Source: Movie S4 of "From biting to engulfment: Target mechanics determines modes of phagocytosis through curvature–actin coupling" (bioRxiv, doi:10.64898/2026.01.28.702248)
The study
The authors combine computer simulations of two deformable membranes with live imaging to ask how the mechanical properties of a target affect its interaction with a phagocyte. In this part, cultured macrophages are given giant unilamellar vesicles (GUVs; POPC and biotin-DOPE) whose membrane tension is set by the sucrose solution inside them.

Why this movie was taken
It is one of the examples with low-tension GUVs, filled with 270 mOsm sucrose, hypoosmotic to the PBS (285 mOsm). Green: macrophages, with actin labelled by LifeAct-GFP and cytosol by CellTracker Green CMFDA, both in the same colour. Magenta: AlexaFluor 647 anti-biotin antibody coating (opsonizing) the GUVs. Single panel, spinning disk confocal, 60x objective, 37°C. Frames are stated to be 30 s apart; the file has 12 frames. No clock or scale bar is visible in the frames seen; GUVs were made at 10 to 100 µm in diameter. The macrophage line is not stated for this experiment.

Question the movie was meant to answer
How do macrophages and a low-tension, antibody-coated vesicle interact over time, and what happens to the shape, position and label of each?

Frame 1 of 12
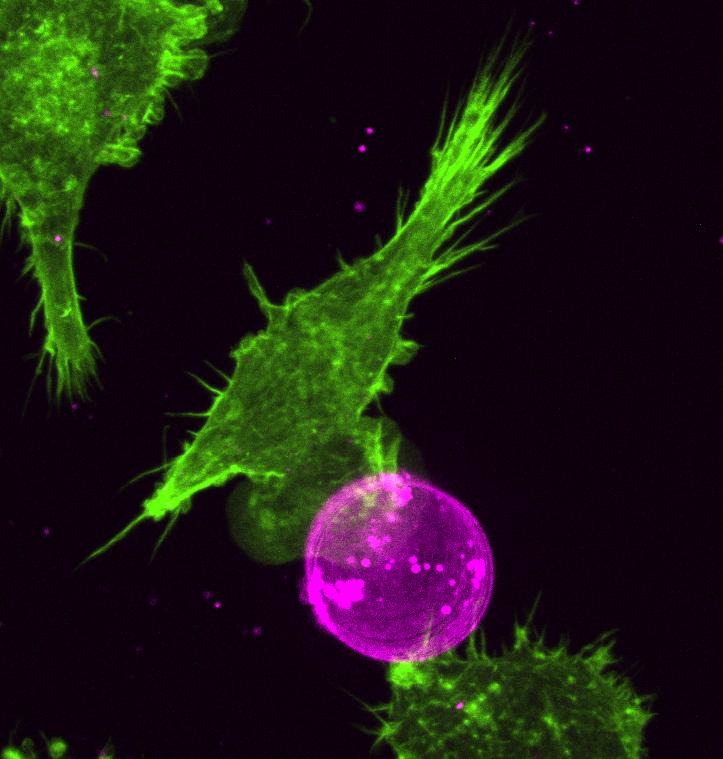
Macrophages are meeting an antibody-coated vesicle that has membrane to spare. In Fc-mediated phagocytosis generally, Fcγ receptors bind the antibody and signal through Src-family kinases and Syk, and branched actin then pushes a cup around the target. This GUV has no cytoskeleton, so its resistance to deformation comes mainly from membrane tension. Its contents are hypoosmotic to the PBS, so water should leave and slacken the membrane. The experiment asks whether such a target is engulfed whole, or is pulled, squeezed or nibbled instead.

Two macrophages already touch the vesicle. The elongated cell, polarised with a fan of actin-rich filopodia or retraction fibres at its far end, reaches it with bright finger-like protrusions. Beside these, dim, smooth-edged lobes with little cortical brightness are probably blebs or cell body lifted off the glass; one already overlaps about a quarter of the vesicle's projected face, as far as its middle. A second macrophage meets the opposite side with a bright focus, probably actin, although LifeAct shares its channel with the cytosolic dye.

The GUV remains nearly spherical, with no complete cup around it, so any slack is not yet visible in its outline. Its antibody coat is uneven, with dense patches, one where the protrusions land. Others lie away from contact, so patchiness alone does not show receptor-driven clustering. The few antibody puncta over the cells could be earlier uptake or surface-bound debris.

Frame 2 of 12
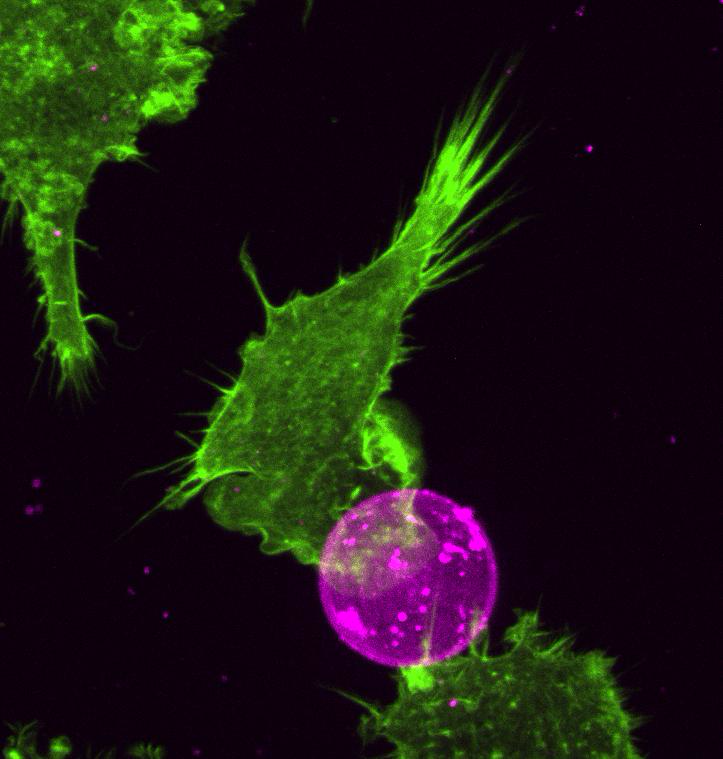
The elongated macrophage is committing more of its body to the vesicle, building actin at the contact while it draws in its other ends. Its narrow lower process, beside the contact, shortens and its rear fan slides a little toward the GUV, so the cell is probably contracting or moving forward as well as spreading. The lobe next to that process, smooth before, gains a brighter, folded margin that reaches the GUV. Beside the contact, the separate fingers give way to a dense actin-rich ruffle, and the cell now overlaps over a third of the vesicle's face. This is probably Arp2/3-driven protrusion, fed by Fcγ receptor signalling. The lobes may have been blebs now regaining an actin cortex; a dim, smooth rim still borders the ruffle.

The vesicle shifts slightly toward the second macrophage, which keeps its bright focus and a thin process on the surface, so both cells may be holding it. Antibody patches have rearranged, by rolling or by flow in the fluid membrane, without clearly gathering at either contact. The GUV stays round and appears slightly smaller; the doubled outline earlier suggests it moved during imaging, so this is not firm evidence of volume loss.

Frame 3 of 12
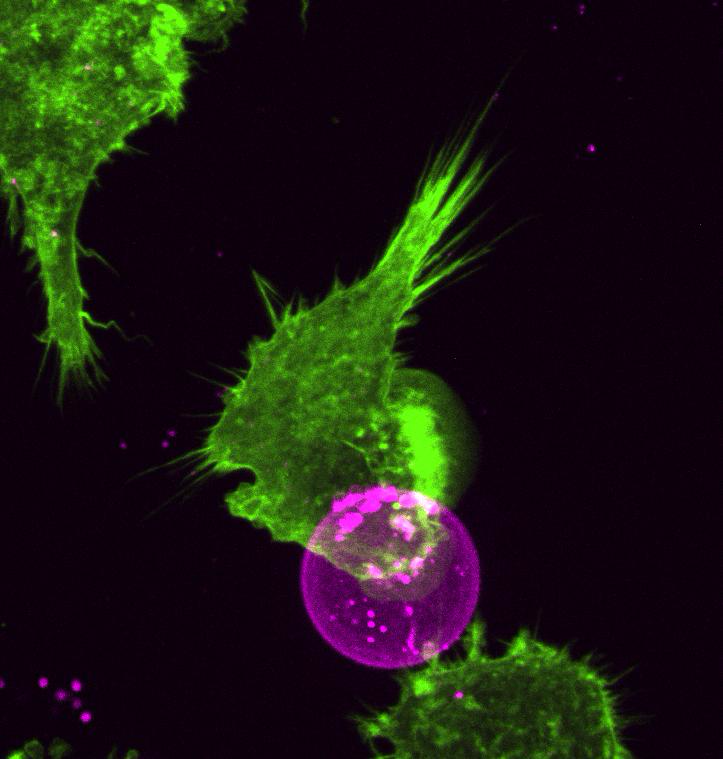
The elongated macrophage is moving bodily toward the vesicle and turning its contact into an organised actin structure, where the antibody coat is now gathering. Its rear fan slides forward by about a quarter of the GUV's diameter, and its front reaches its widest spread so far, over nearly half of the vesicle's projected face. A scalloped actin rim arcs across the vesicle with antibody clumps along it, and larger patches crowd where the cell body meets the GUV. The large patches on both flanks are gone, while a similar group of small puncta remains away from this cell. That favours coat flowing or being dragged through the fluid membrane over simple rolling. Fcγ receptor binding and actin flow probably drive it.

Next to the vesicle, the ruffle has become a thick, intense actin band bordering a larger, dim, smooth dome; another dim lobe extends past the rim over the GUV. These are probably pressure-driven blebs, actin-poor and cytosol-filled, though thick cell body out of focus could look similar.

The second macrophage's contact focus fades, but a thin antibody-bearing strand still leads to it. The GUV shifts sideways yet stays round and unengulfed.

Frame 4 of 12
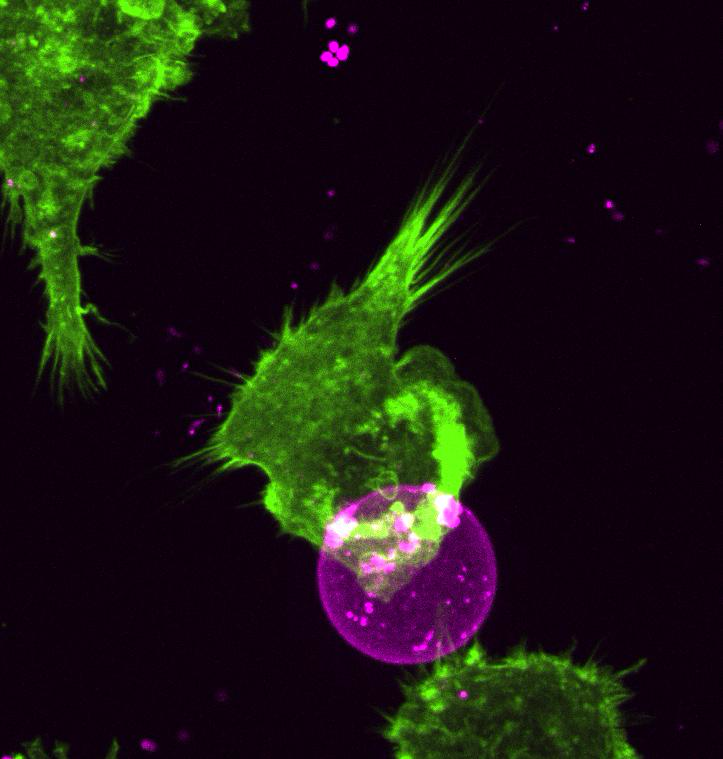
The elongated macrophage is drawing its actin and the bound antibody coat into a band across the vesicle, probably an early cup lip. The scalloped rim becomes a thicker belt ending in an intense patch at each flank of the GUV, where actin and antibody signals now overlap. The row of antibody clumps along the GUV's cell-facing edge has largely gone. Coat there was probably dragged through the fluid membrane with receptor-linked actin, though rotation could contribute. A belt encircling the vesicle would look brightest at its flanks, but these frames cannot show whether it closes or contracts.

Ahead of the belt, the dim lobe narrows into a tapered tongue carrying antibody clumps. The tip reaches about two-thirds of the way across the vesicle, but the covered area shrinks slightly, so the front sharpens rather than spreads. The dome beside the actin band gains a thin, folded, actin-lined edge, consistent with a bleb rebuilding its cortex or becoming a ruffle. The rear fan moves in again and the side lobe follows, so the whole cell compacts against the GUV. A small antibody-free ring appears at the contact, perhaps a macropinosome or a membrane fold.

The second macrophage lays faint, splayed filaments on the vesicle, which shifts back sideways but stays round, without a visible neck.

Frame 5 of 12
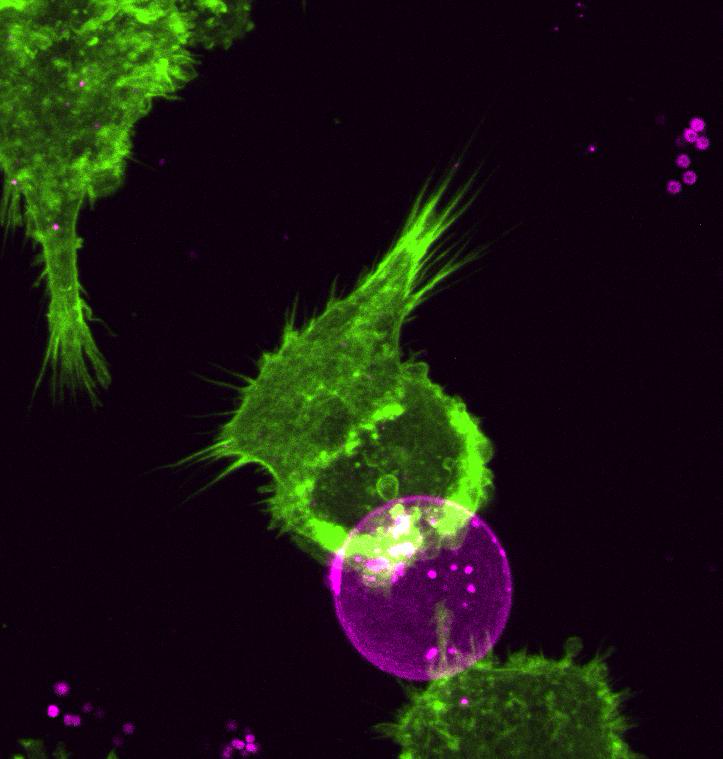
The elongated macrophage is reorganising its actin into a ring around an actin-poor zone rather than pushing a cup further over the vesicle. The thick side band moves out to the dome's edge, a new band crosses the cell body, and a third joins the contact, leaving a dim interior behind the GUV. In other work, macrophages engulfing large IgG-coated beads disassemble actin at the cup base while pseudopods advance (PMC4634337). Here the dim zone lies mostly beyond the vesicle, so raised or thick cell body is also possible. Small rounded blebs on the outer band suggest cortical pressure.

Antibody and actin now overlap in one cluster off the middle of the belt. The intense flank patches are gone, weakening my encircling-belt reading. The tapered tongue pulls back from about two-thirds to just over half of the vesicle's diameter, and the covered area falls to about a third, so cup advance has reversed.

The GUV moves about a tenth of its diameter toward the second macrophage, whose process on it thickens beside new short filaments. The second cell may be pulling, or the first cell's actin-rich front may be pushing; the movie does not separate these. The vesicle stays round, with no visible neck.

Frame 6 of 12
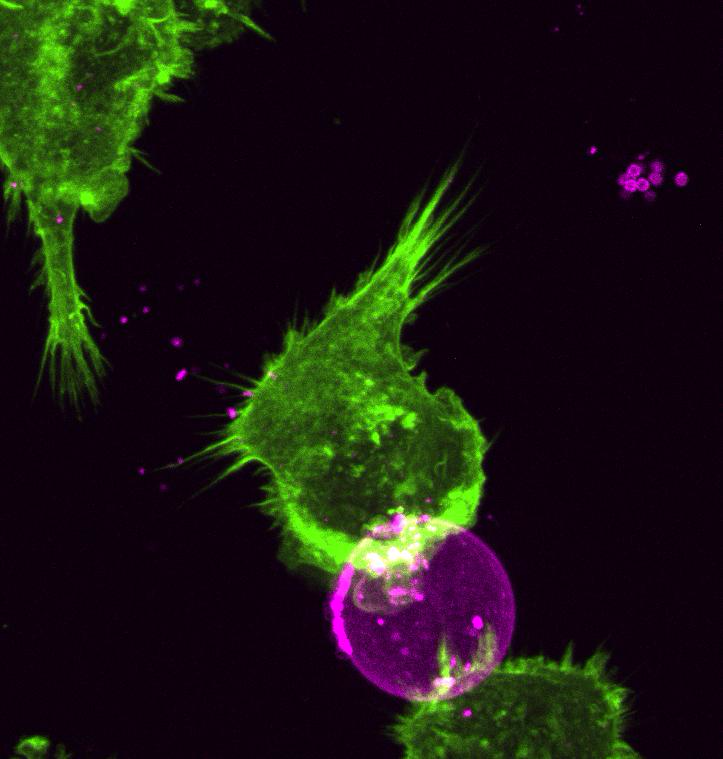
The elongated macrophage is dismantling part of its actin ring while keeping actin at the vesicle contact. The band across its body breaks into patches and the outer side band thins, but the bands flanking the GUV and the belt on it stay intense, so the ring I described was transient. Ahead of the belt, a dim, rounded lobe with a thin rim replaces the tapered tongue, probably a fresh bleb. It holds the front just over halfway across the vesicle without extending it, and total coverage slips a little.

Antibody clumps now sit at and just beyond the GUV's cell-facing edge, over the macrophage. Receptor-coupled actin may be dragging coat rearward, or small membrane pieces may be being nibbled off; overlap in projection could look the same. A thick antibody band also lengthens along one flank with little actin, so coat accumulates outside the belt too.

The second macrophage strengthens its hold: two brighter processes reach over the vesicle, and actin and antibody overlap at one base. The GUV moves another tenth of its diameter toward this cell, pulled by it or pushed by the first. It remains round and unengulfed.

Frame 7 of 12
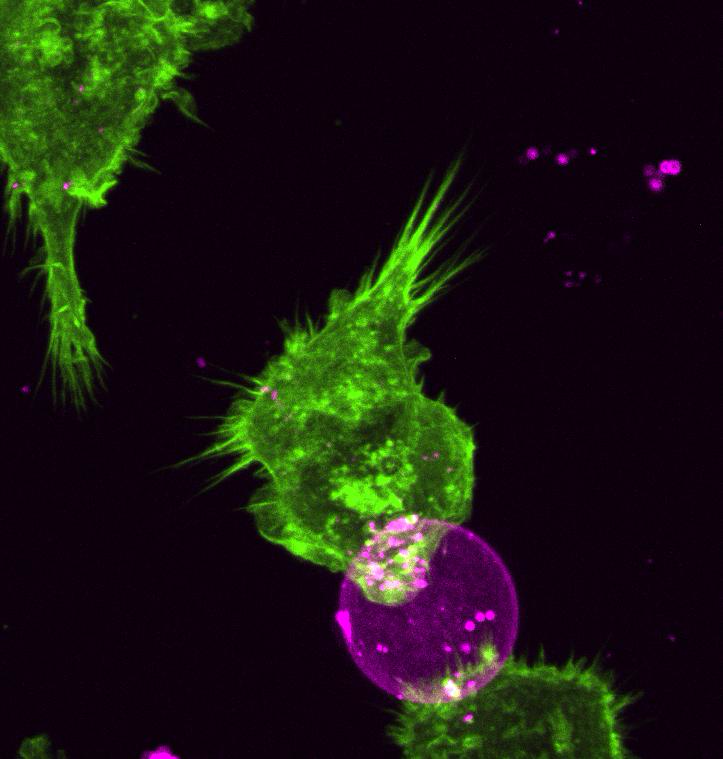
The elongated macrophage is giving up the flanks of the vesicle and concentrating its hold in a compact central pad. The dim lobe ahead of the belt now carries actin signal right to its rounded front, as expected if a bleb is rebuilding its cortex and becoming a working protrusion. Yet the covered area falls to about a quarter of the vesicle's face and the front draws back slightly, so this is not cup spreading. The thick bands flanking the GUV thin sharply, and a bright mass appears in the cell body behind the contact, so actin is probably disassembling at the sides and reassembling centrally.

Within the pad, antibody breaks into many clumps interspersed with actin patches, overlapping less than before. Fcγ receptor clusters between podosome-like actin foci could give this pattern, as could small pinched buds of slack membrane. The flank antibody band shortens, perhaps feeding the pad or rotating away. Clumps at the cell-facing edge move no deeper into the macrophage, so nibbling remains unproven.

The second macrophage's tall processes settle into a low, spiky fringe around a persistent actin-antibody focus. The GUV stays round, with no measurable shrinkage.

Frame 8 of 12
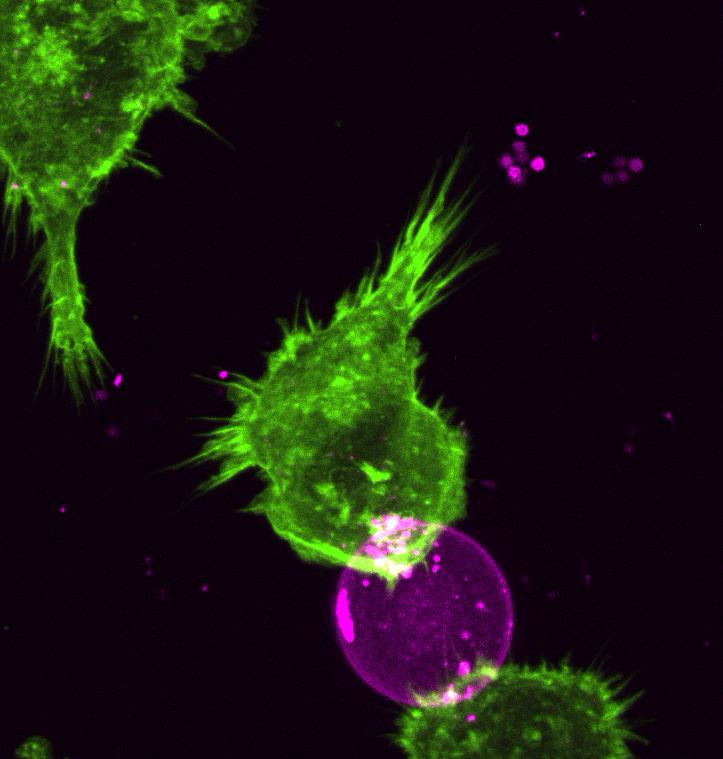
The elongated macrophage pulls its pad back and compacts the contact instead of extending it around the vesicle. The rounded lobe retracts toward the cell body, leaving a short actin spike at its front, and its scattered antibody clumps crowd into a tight cluster near the GUV's cell-facing edge, about a third of it now past that edge. This fits receptor-linked actin flowing rearward, perhaps with myosin contraction, and dragging coat through the fluid membrane. Coverage drops to about 15% of the vesicle's face, a continuation of the retreat since the tongue was longest. The attempted cup is being abandoned, and coat is moving toward the cell as it withdraws.

Actin shifts back to the rim: the mass behind the contact shrinks to small wedges, while a thick, continuous band forms along the cell margin and runs onto the GUV, overlapping antibody at its end. The band could brace or pull on the contact.

The flank antibody patch lengthens again, so its earlier shortening was not steady drainage into the pad. The second macrophage's fringe condenses into a low arc with antibody clumps. The GUV barely moves and stays round, so any slack taken up is too little to alter its outline.

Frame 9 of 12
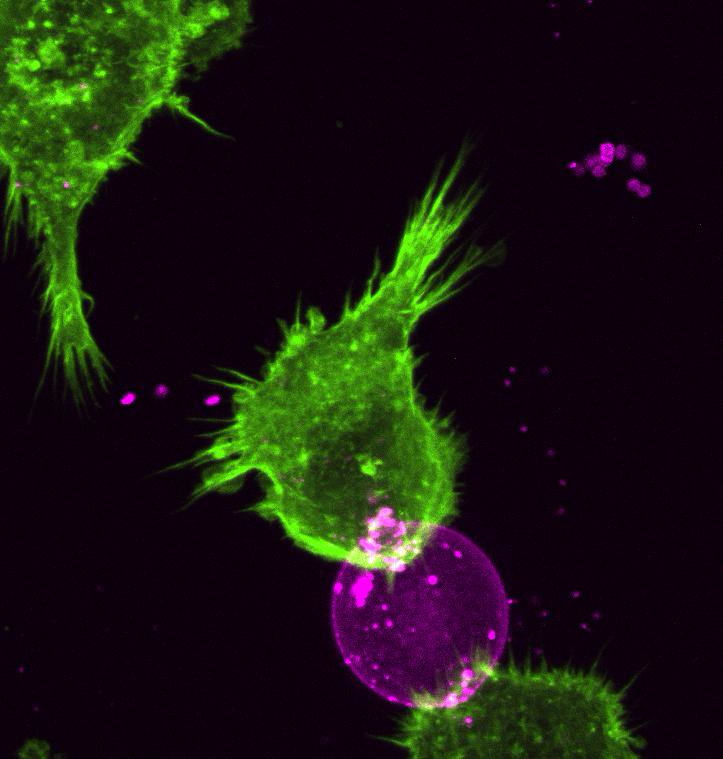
The elongated macrophage appears to be drawing antibody-rich membrane off the contact and past the vesicle's edge, the best sign of nibbling so far. The tight cluster loosens into rounded clumps whose rear ones now lie over the cell body, with fainter ones deeper still. These rear clumps have lost much of their actin overlap, while those at the front keep it. In other work, actin leaves a phagocytic cup as it closes, so they may be small pieces taken up, or buds still tethered to the slack vesicle. Without depth information, I cannot show scission.

The flank patch leaves the GUV's rim and becomes an irregular clump on its face beside the pad, amid newly visible puncta. Rotation or coat flow could do this, though the second macrophage's clumps hardly move, which argues against simple rigid rolling.

The macrophage keeps its thick marginal band and front spike, but its lip does not advance. The GUV remains round and about the same size, so any membrane removed is a small fraction.

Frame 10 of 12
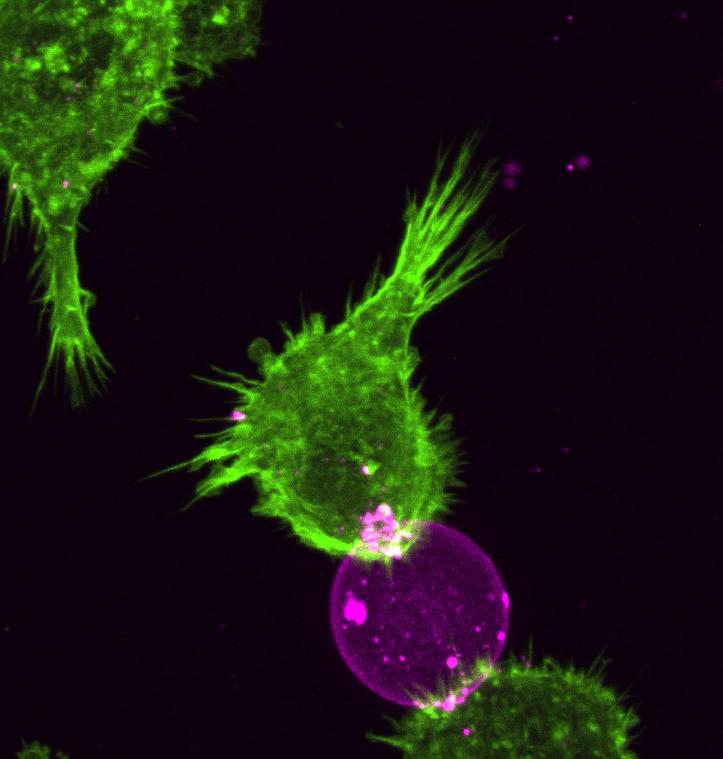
The elongated macrophage keeps reeling antibody-coated membrane to its side of the contact while its lip pulls back slightly. The clumps pack into a compact rosette, about half of it now over the cell body beyond the GUV's edge; the front ones close up against rear ones that stay put. Actin overlap remains strong at the leading side, and one bright spot sits on the rearmost clump, so loss of actin from the rear is incomplete. This fits rearward drag by receptor-linked actin on buds still tethered to the GUV, so the rosette adds no evidence of scission.

Deeper in the cell, a bright antibody punctum now sits on an actin-rich spot that lacked it before. It may be a nibbled piece in an actin-associated phagosome, or a floating particle caught by a dorsal ruffle; a free particle seems to have been caught among the side filopodia too.

The flank patch rounds up and moves away from the pad, so not all coat is being drawn in. Coat clumps at the second macrophage gather closer to its edge. The GUV keeps its size and round shape, so the membrane gathered so far costs it little.

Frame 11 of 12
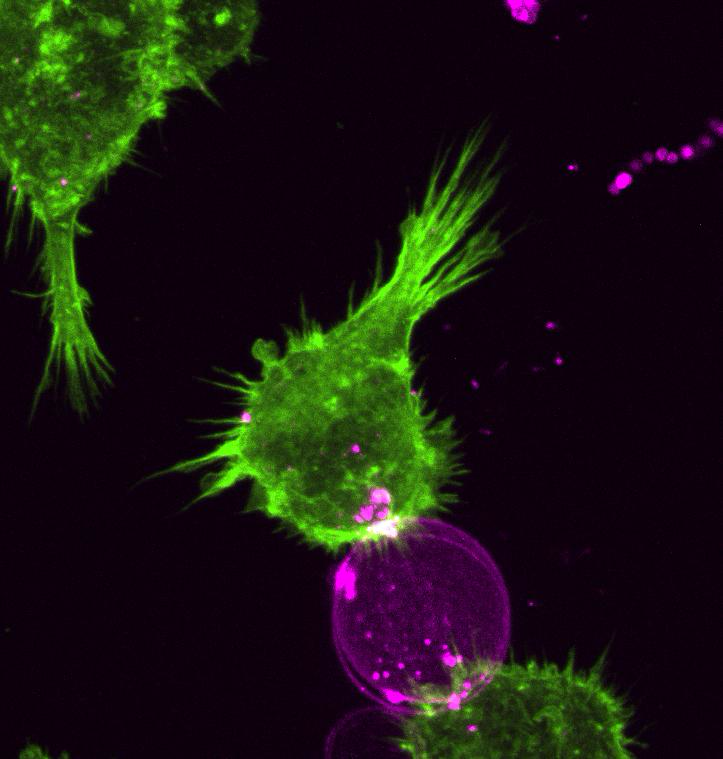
The elongated macrophage is sorting its gathered antibody coat into two populations, which strengthens the case for nibbling. The rosette splits: most rear clumps become distinct, rounded bodies over the cell with little actin signal, while the front ones condense into one intense actin-antibody patch at the GUV edge. Pieces taken up could shed actin this way while the patch keeps pulling, but tethered buds remain possible because no scission is visible. The deeper punctum moves farther into the cell by about a tenth of the GUV's diameter and loses its bright actin spot, as a sealed phagosome would. The filopodial particle is drawn to the cell edge.

The lip withdraws further, leaving well under a tenth of the vesicle's face covered, with only short actin spikes splayed over it. The flank patch shifts toward this macrophage as patches on the opposite rim disappear, suggesting partial rotation or coat flow. More coat clumps lie near the second macrophage's actin fringe. The doubled outline suggests the GUV moved during imaging, perhaps jostled by a newly arrived vesicle, but it stays round with no clear shrinkage.

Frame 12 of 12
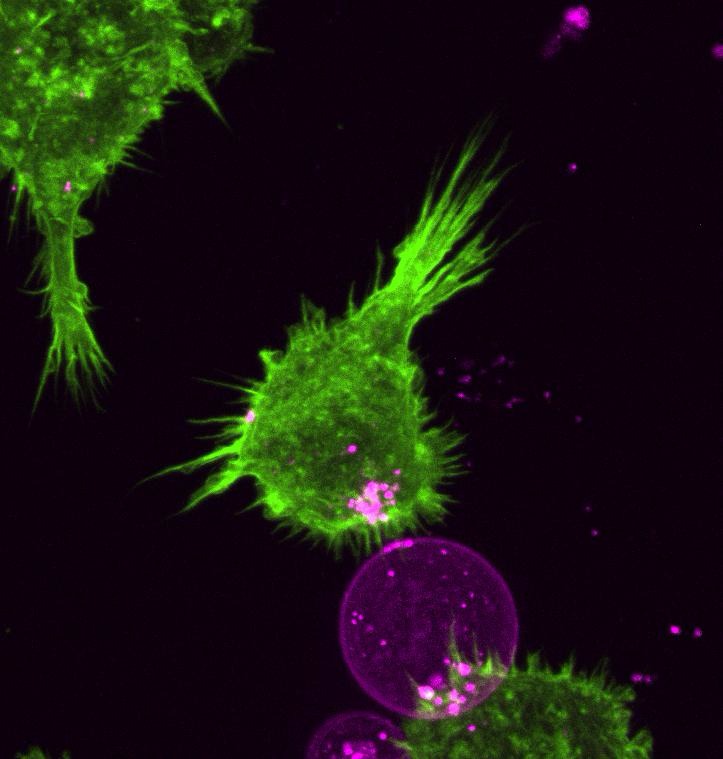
The elongated macrophage separates from the vesicle and keeps the antibody-coated material it gathered, the strongest evidence yet for nibbling (trogocytosis). The intense actin-antibody patch leaves the GUV edge and joins the rear clumps in a larger cluster inside the cell margin. A dark gap now separates the cell body from the vesicle, bridged at most by filopodia. With no tether visible, the tethered-bud reading weakens: scission has probably occurred, though some clumps may still be surface-bound. Actin signal persists in the cluster, so uptake may be incomplete.

Both partners move apart. The macrophage's actin margin draws back while the GUV moves about a tenth of its diameter toward the second macrophage, which extends actin spikes over it among denser, rounded antibody clumps. This cell may be pulling it away and beginning to nibble too; release by the first cell or a push from the neighbouring vesicle could contribute. Coat lost from the flank probably supplies the new band facing the first macrophage, through rotation or flow.

The vesicle stays intact, round and about the same size. Within this movie, local coat removal, probably with membrane, replaces whole engulfment. In other work on GUVs, lipid dye travels with the antibody in such bites, and low membrane tension favours them (PMC12716991).

